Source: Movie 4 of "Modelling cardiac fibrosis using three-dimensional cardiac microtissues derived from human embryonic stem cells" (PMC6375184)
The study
The authors build spheroids from cardiomyocytes and mesenchymal stem cells, both differentiated from H9 human embryonic stem cells (mixed 4:1, 50,000 cells per well in ultra-low attachment plates), and test what TGF-β1, a pro-fibrotic growth factor, and other pro-fibrotic compounds do to them.

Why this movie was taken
It shows one live TGF-β1-treated spheroid on day 14; the fibrosis protocol in the paper is 5 ng/ml TGF-β1 for 2 weeks. A companion movie shows a spheroid of both cell types with no TGF-β1 mentioned. The image is greyscale transmitted light with no fluorescent marker, in a single panel. The paper describes recording spheroids on a microscope with an on-stage incubator at 37 °C and 5% CO2, and tracing grey level over time in chosen regions to analyse beating. Frame interval, duration and scale are not given; many of the file's frames are repeats.

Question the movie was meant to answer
Does the treated spheroid contract during the recording, and if so, what is the timing and pattern of the movement?

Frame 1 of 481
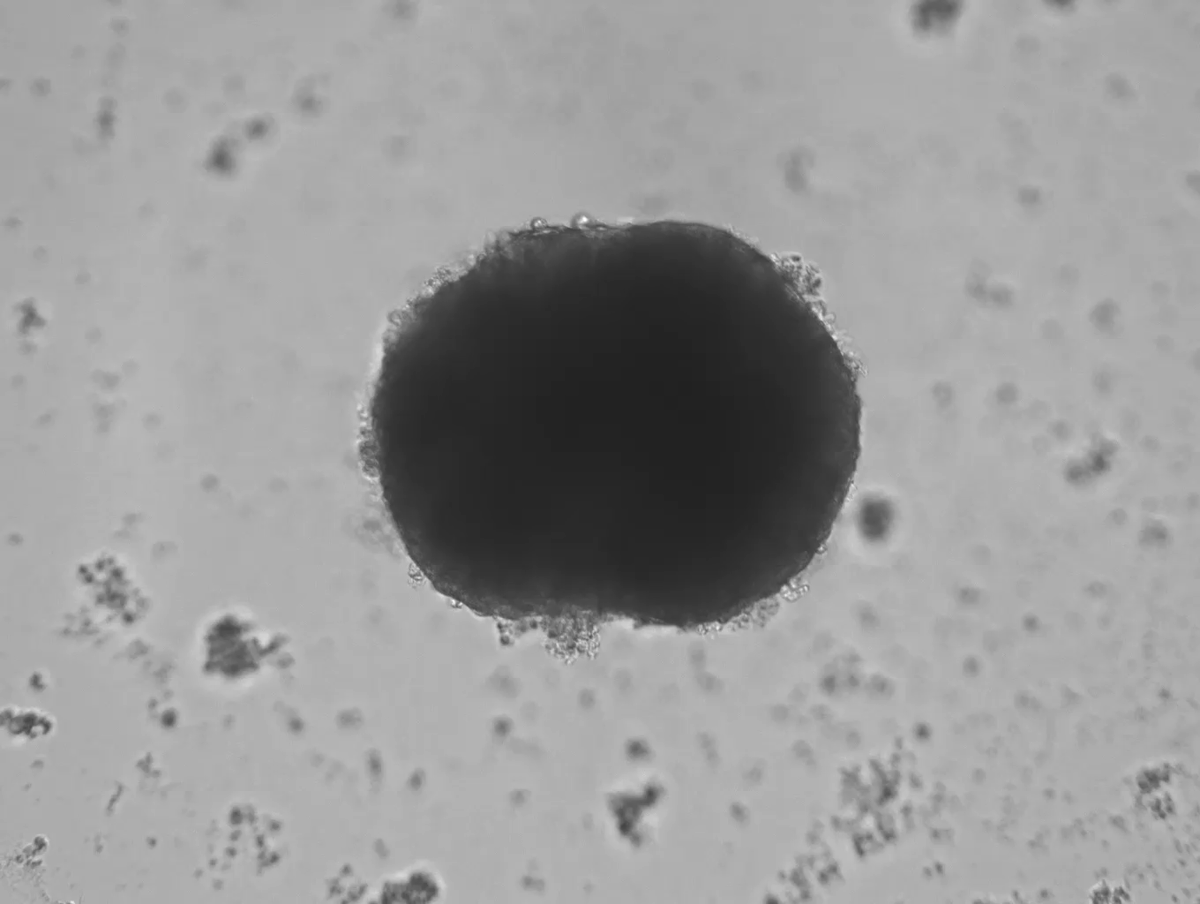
This spheroid is a miniature heart-like tissue in which human stem-cell-derived cardiomyocytes supply the force and mesenchymal stem cells, mixed in at one for every four, supply the stroma. In cardiac tissue generally, an action potential spreads between cardiomyocytes through gap junctions, calcium enters and is released from internal stores, and sarcomeres shorten together; recovery follows as calcium is pumped away. Stem-cell-derived cardiomyocytes often fire spontaneously, so no pacing is needed. TGF-β1 typically pushes stromal cells toward a myofibroblast state that deposits collagen, which can stiffen tissue and slow or block conduction. The recording asks whether the tissue still beats after this treatment, and how regularly. The treatment itself rests on the label alone: the companion clip, described without TGF-β1, shows this same spheroid among the same loose cells, so it is no independent control.

By day 14 the cells hold together as one compact body, so thick and dense that transmitted light hardly passes and only the rim can report movement. Its smooth, well-defined edge suggests strong cohesion, while shallow indentations on opposite sides give it a slightly two-lobed outline, perhaps from incomplete merging of aggregates or uneven compaction. Small rounded cells and granular clumps cling to the surface and litter the well, probably shed or dying cells. One still frame cannot reveal contraction, collagen content or the phase of a beat; this outline is simply the reference.

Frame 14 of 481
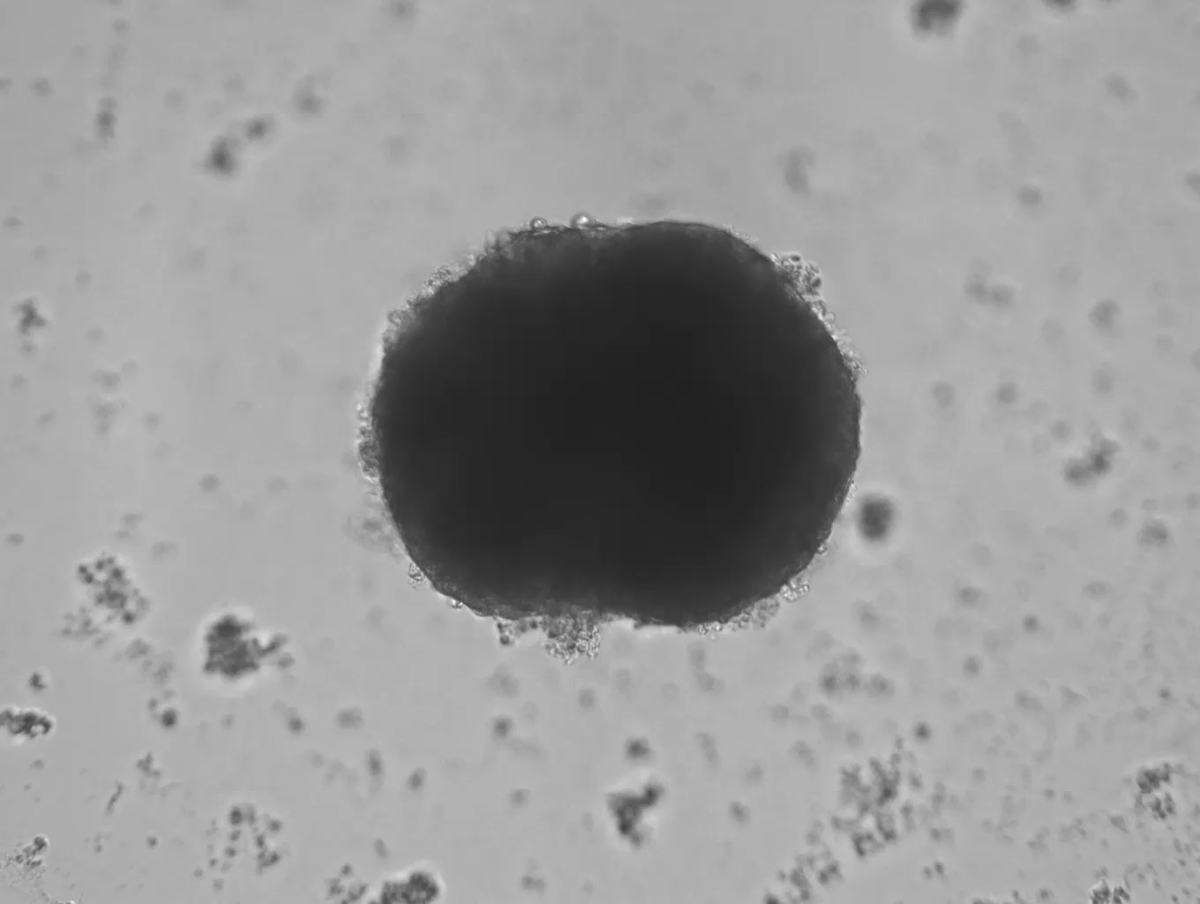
The spheroid shows no contraction over this short stretch: its rim, both indentations and the small cells stuck to its surface hold their positions in every frame sampled, to within the flicker between neighbouring frames. The simplest reading is that the cardiomyocytes are at rest between beats, with cytosolic calcium low and sarcomeres relaxed, so the first outline probably serves as a relaxed baseline.

This stillness cannot yet be put down to TGF-β1. Spontaneously firing cardiomyocytes spend much of each cycle at rest, the real time covered is unknown, and repeated frames could make it very brief. A twitch confined to the opaque core, or directed along the line of sight, could also go unseen. Stiff matrix or failed conduction would become a stronger explanation only if the rim stayed still much longer.

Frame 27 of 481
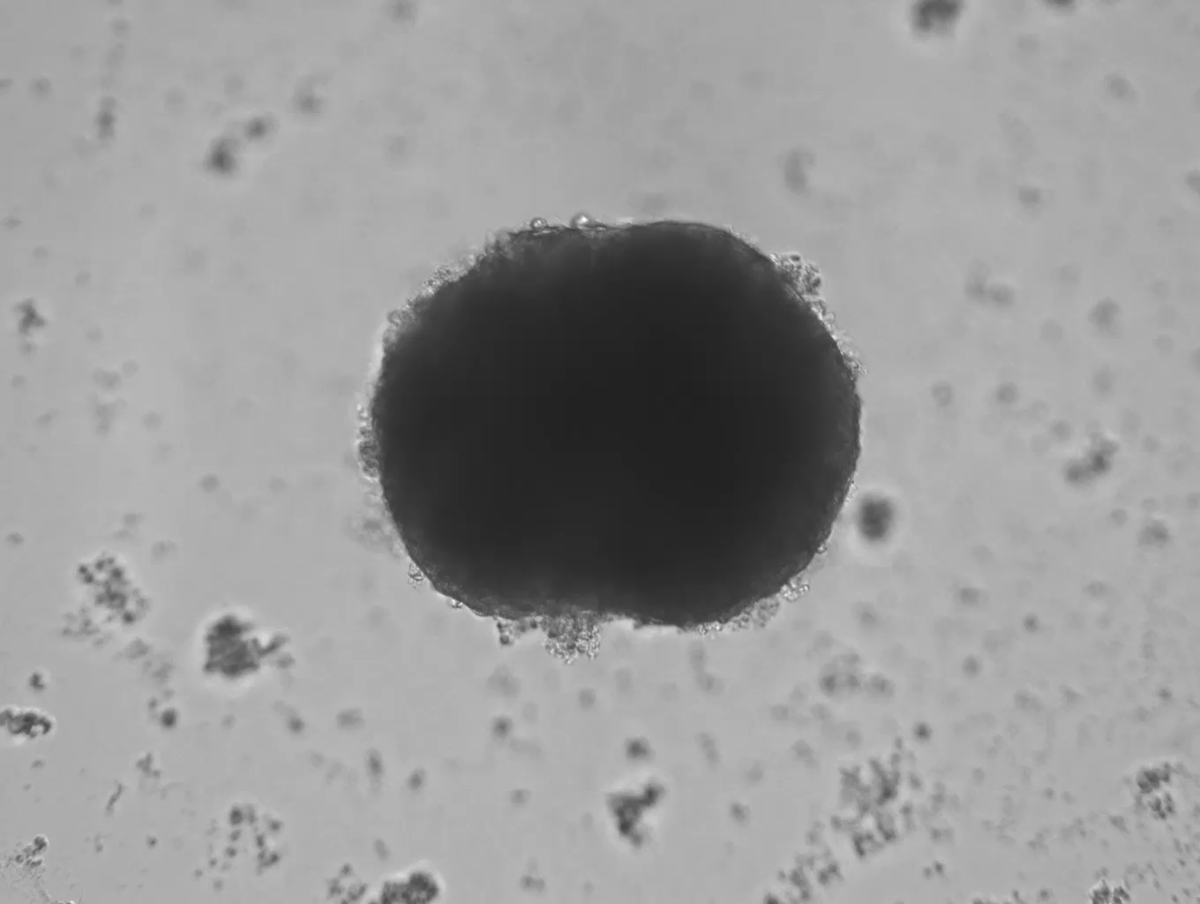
The spheroid remains mechanically quiet: its rim, both indentations and the cell clusters attached to it stay in register from frame 14 to frame 27, so no contraction has been visible since the recording began. The loose clumps lying in the well also keep their places, which means neither drift of the dish nor fluid pushed by a moving tissue is detectable, and they give a fixed reference against which even a small pull of the rim should show later.

The longer rest still fits cardiomyocytes waiting between spontaneous beats, probably with low cytosolic calcium while their membranes have yet to reach threshold. It makes rapid, continuous beating at the rim somewhat less likely, but only if these frames are not mostly repeats. A slow rhythm, weak contraction masked by stiff stroma, and silent cells remain indistinguishable.

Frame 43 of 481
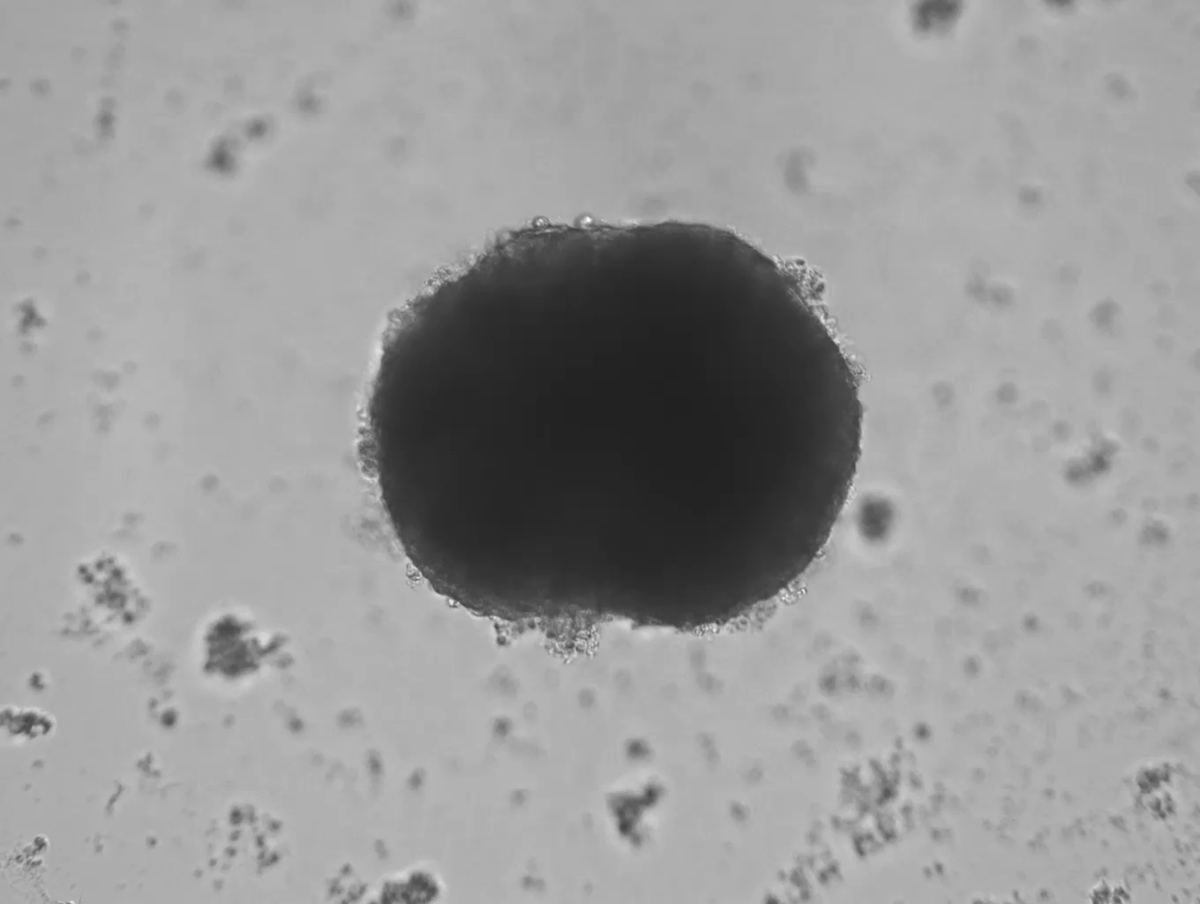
The spheroid makes its first visible movement, an active deformation with two pushes, and it probably marks a contraction. The attached cells leave rest between frames 33 and 34, reach their furthest point at frame 36, slip back to about half of it by frame 39, and are driven out again to roughly four fifths by frame 42. They are still displaced at frame 43. Loose clumps in the well stay put, so dish drift cannot explain this.

The cells slide along the surface in the same rotary sense all the way round, hence in opposite directions on the upper and lower edges, which amounts to a turn of about one degree. The lobe carrying the shoulder cluster moves most, several times further than the opposite flank, so the pull is uneven. The outline lengthens by just under 1% along its long axis and shortens by about half that across it, as expected if cardiomyocytes shorten mainly across the body and bulge it lengthwise, though tilting could contribute.

Calcium-triggered sarcomere shortening is the likely source, though unseen. A second push in the same direction, without the tissue first swinging past rest, is harder to explain as passive rebound than as renewed pulling; a single contraction that rocks the body through one position and back also remains possible. Nothing here can yet be credited to TGF-β1, and one movement sets no rhythm.

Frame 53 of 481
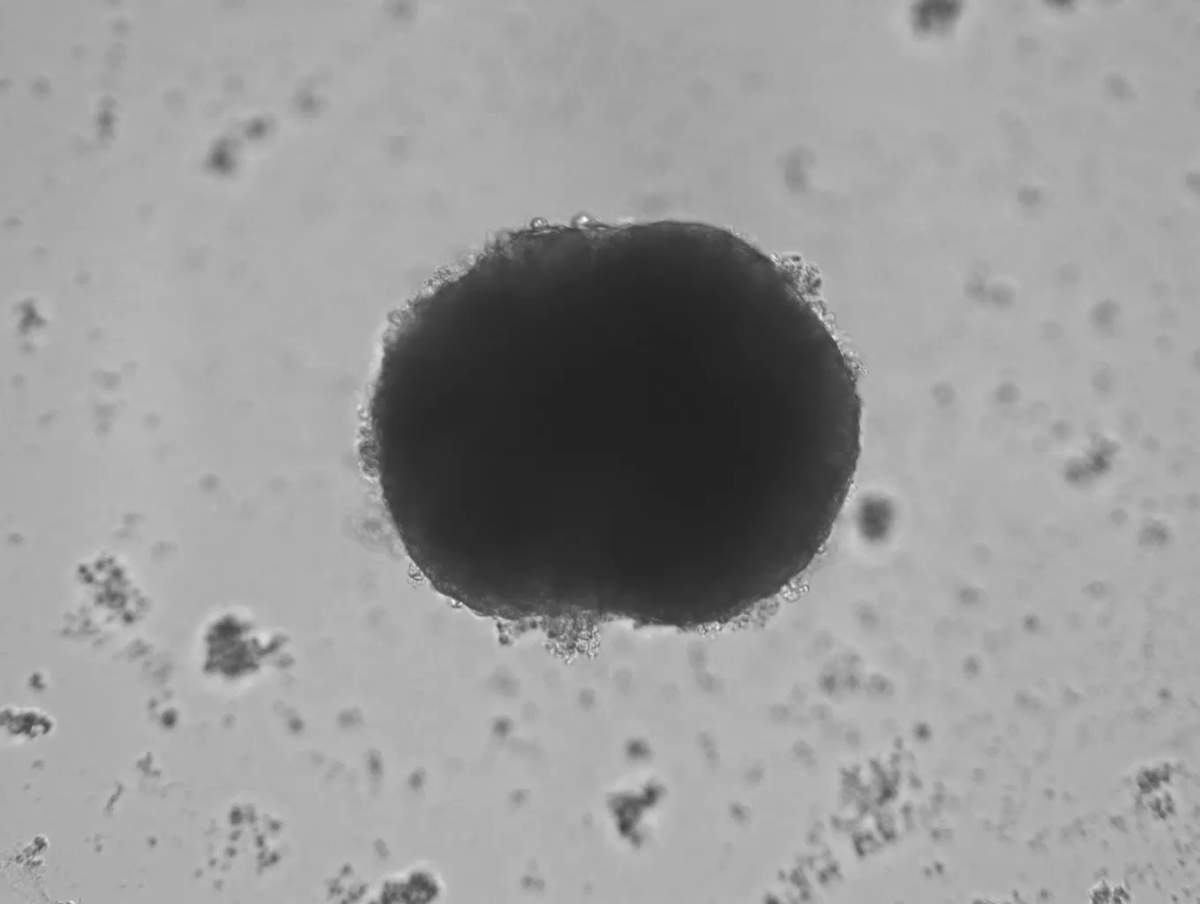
The spheroid is now moving back, which probably makes the earlier displacement a reversible, beat-like cycle rather than a lasting shape change. Small cells on the upper rim and those along the lower edge slide in opposite directions while loose clumps in the well stay fixed, and the outline narrows slightly, undoing the earlier widening. Most of this shift occurs between frames 43 and 48, and the rim then holds nearly still to frame 53.

The likely cause is relaxation: cardiomyocytes clear calcium, crossbridges detach, and the stretched matrix and cell contacts recoil. The narrower outline lasted through the long quiet start, whereas the wider one was brief, which favours narrow as rest and a contraction that bulges or twists the tissue in projection. The opposite assignment, with narrowing as active shortening, remains possible. Some beating-like activity therefore probably survives TGF-β1, but one excursion cannot show its rhythm or whether the treatment weakened it.

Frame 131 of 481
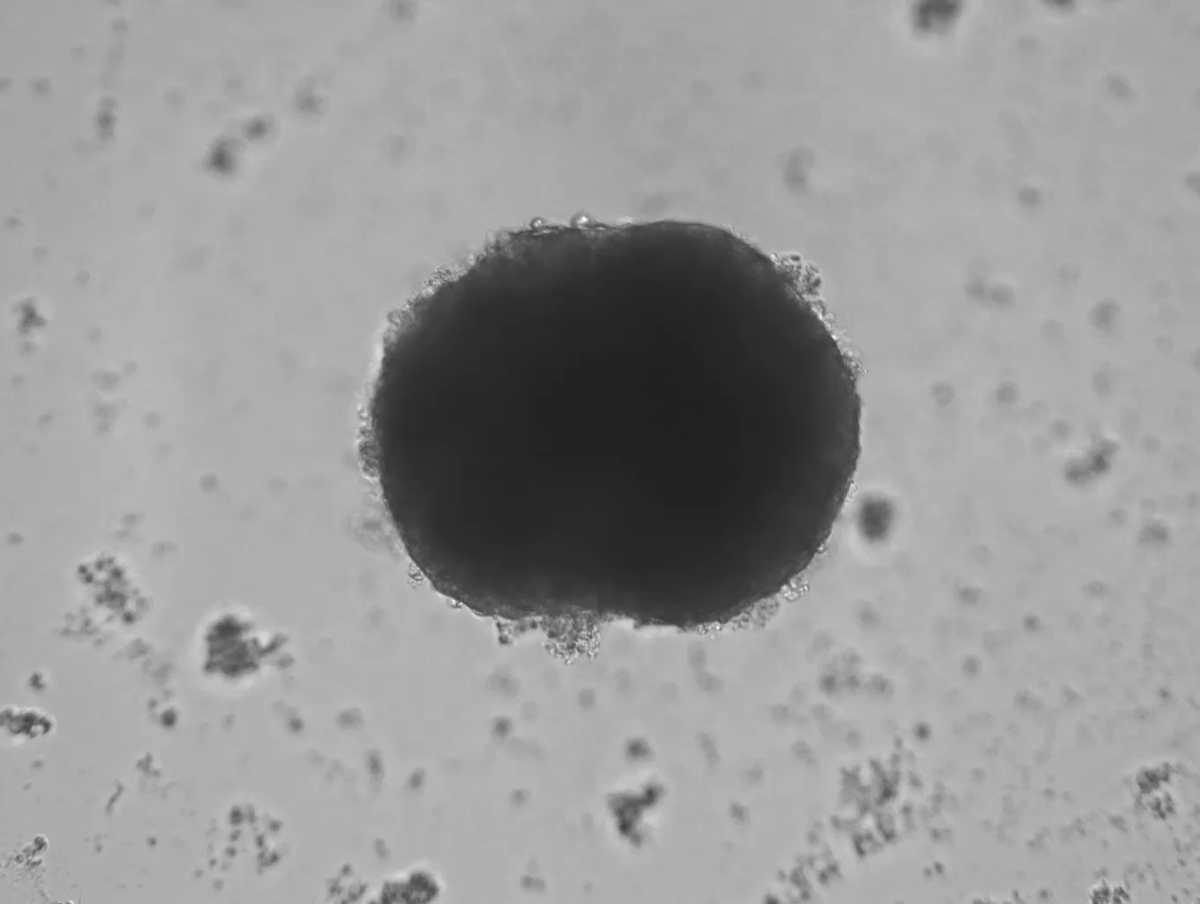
The spheroid beats again, which makes spontaneous cardiomyocyte contraction the most likely cause of the first excursion. After complete quiet from frame 53, the attached cells start to move at frames 86 to 87, turning around the rim in the same sense as before. The movement again has two pushes: a first peak at frame 89, a return to about a third of it at frame 92, and a second, smaller peak at frame 95. Most of the release is over by frame 99 and a small remnant fades over the following frames, while loose clumps in the well do not follow. The rim is then quiet to frame 131, so no lasting deformation has built up.

The repeat of both pushes, in the same order and with similar sizes, makes the second one part of the beat rather than an accident. A closely coupled second excitation, or one contraction that rocks the body out, partly back and out again, would both do this. The fast release followed by slow creep suits crossbridge detachment followed by viscoelastic settling of the matrix and cell contacts, though neither is measured. Because displacement is brief and rest long, displacement is more likely the contracted state.

Onsets lie about 53 frames apart, but one interval cannot prove regularity. The tissue labelled as TGF-β1-treated is not silent; whether treatment weakens or slows the beat needs a separate untreated spheroid.

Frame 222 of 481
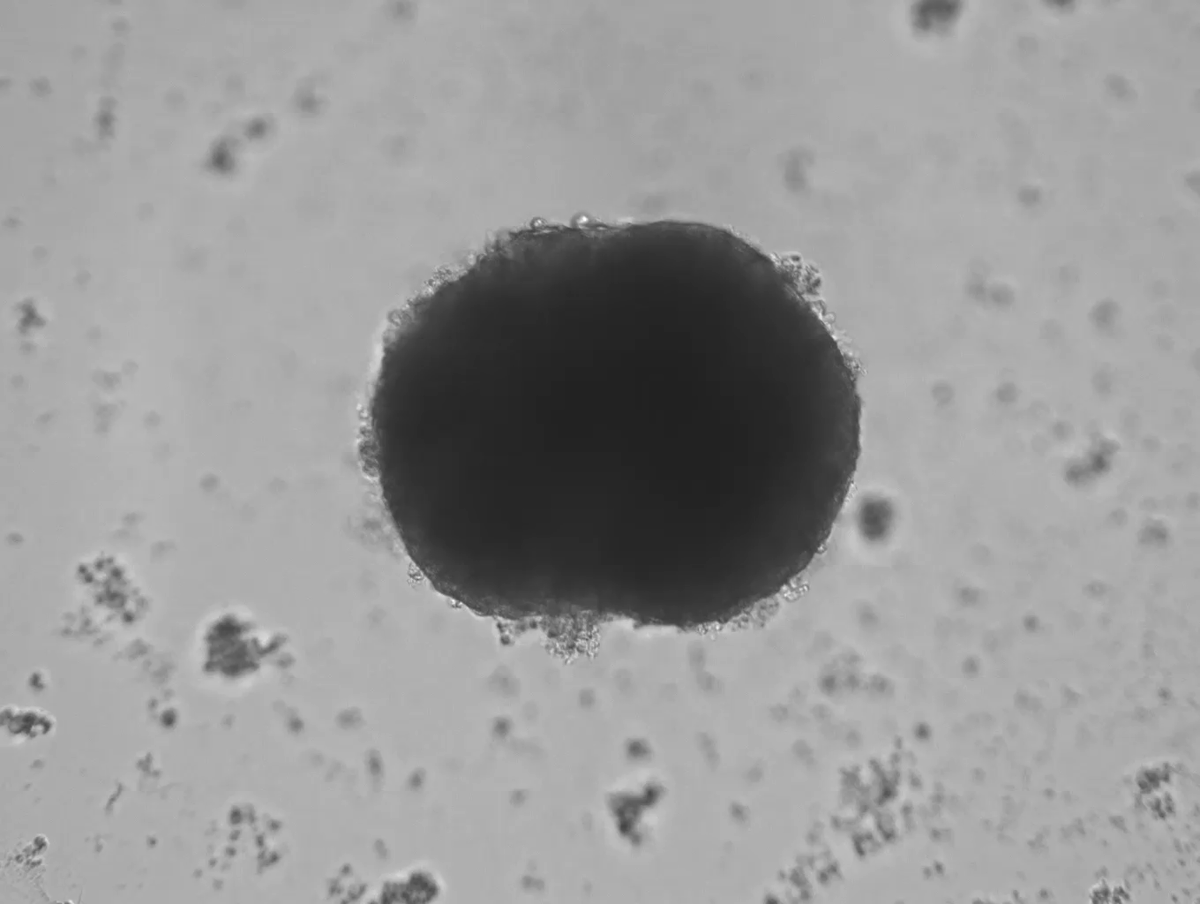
The cardiomyocytes fire twice in this stretch, so the beat is repeating at an almost constant interval. The first begins at about frame 141, with pushes peaking at frames 143 and 149 and a partial return at 146; the second begins at about frame 194, with pushes peaking at 197 and 203 and a partial return at 199. In both, cells all round the rim turn in the same sense and by the same small angle as before, and the loose clumps in the well do not follow. The fast release ends near frames 153 and 207, and only slow settling follows, so the tissue is quiet through the long rest between beats and again to frame 222.

These onsets come about 54 and 53 frames after the ones before them, which is what a steady pacemaker-like rhythm predicts; there is no skipped or extra beat. The first push keeps its size, close to one degree of turn, and the second stays near four fifths of it, which suggests that calcium release and recoil are repeating without obvious fatigue. A second push locked to the first at the same delay looks like a fixed property of this tissue, electrical or mechanical, and not a random extra beat. Any fibrotic stiffening by TGF-β1 would have built up over days, so this stability neither shows nor excludes it.

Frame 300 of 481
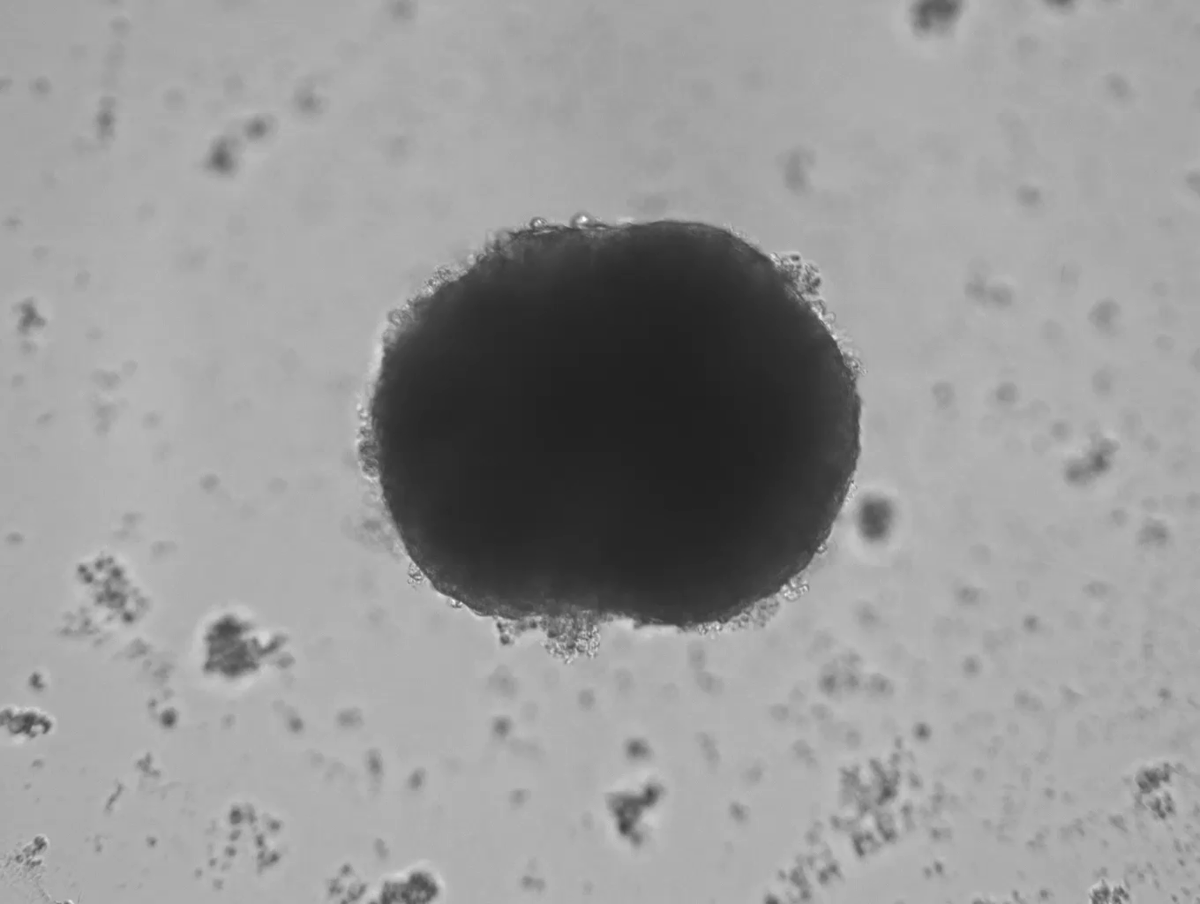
The cardiomyocytes fire once more and the spheroid then returns to its resting shape, so the beat looks paced. Motion starts at about frame 249, about 55 frames after the previous onset. The attached cells turn round the rim to a first peak at frame 251, slip back to about half of it at frames 254 to 255, and are pushed out again to about four fifths at frame 258. The fast release is over by frame 261, and after slow settling the rim is still to frame 300, while the loose clumps in the well do not take part.

With five beats now spaced 53 to 55 frames apart, the spacing would suit slow spontaneous depolarisation in one dominant pacemaker region. The same sense of turn and the same pair of pushes recur each time. Sites on both lobes begin moving within about a frame of one another, and each site makes both pushes. This gives no sign that one lobe makes the first push and the other the second, although a cohesive body would pass any pull from one side to the other. Rim motion therefore cannot map conduction or exclude fibrosis.

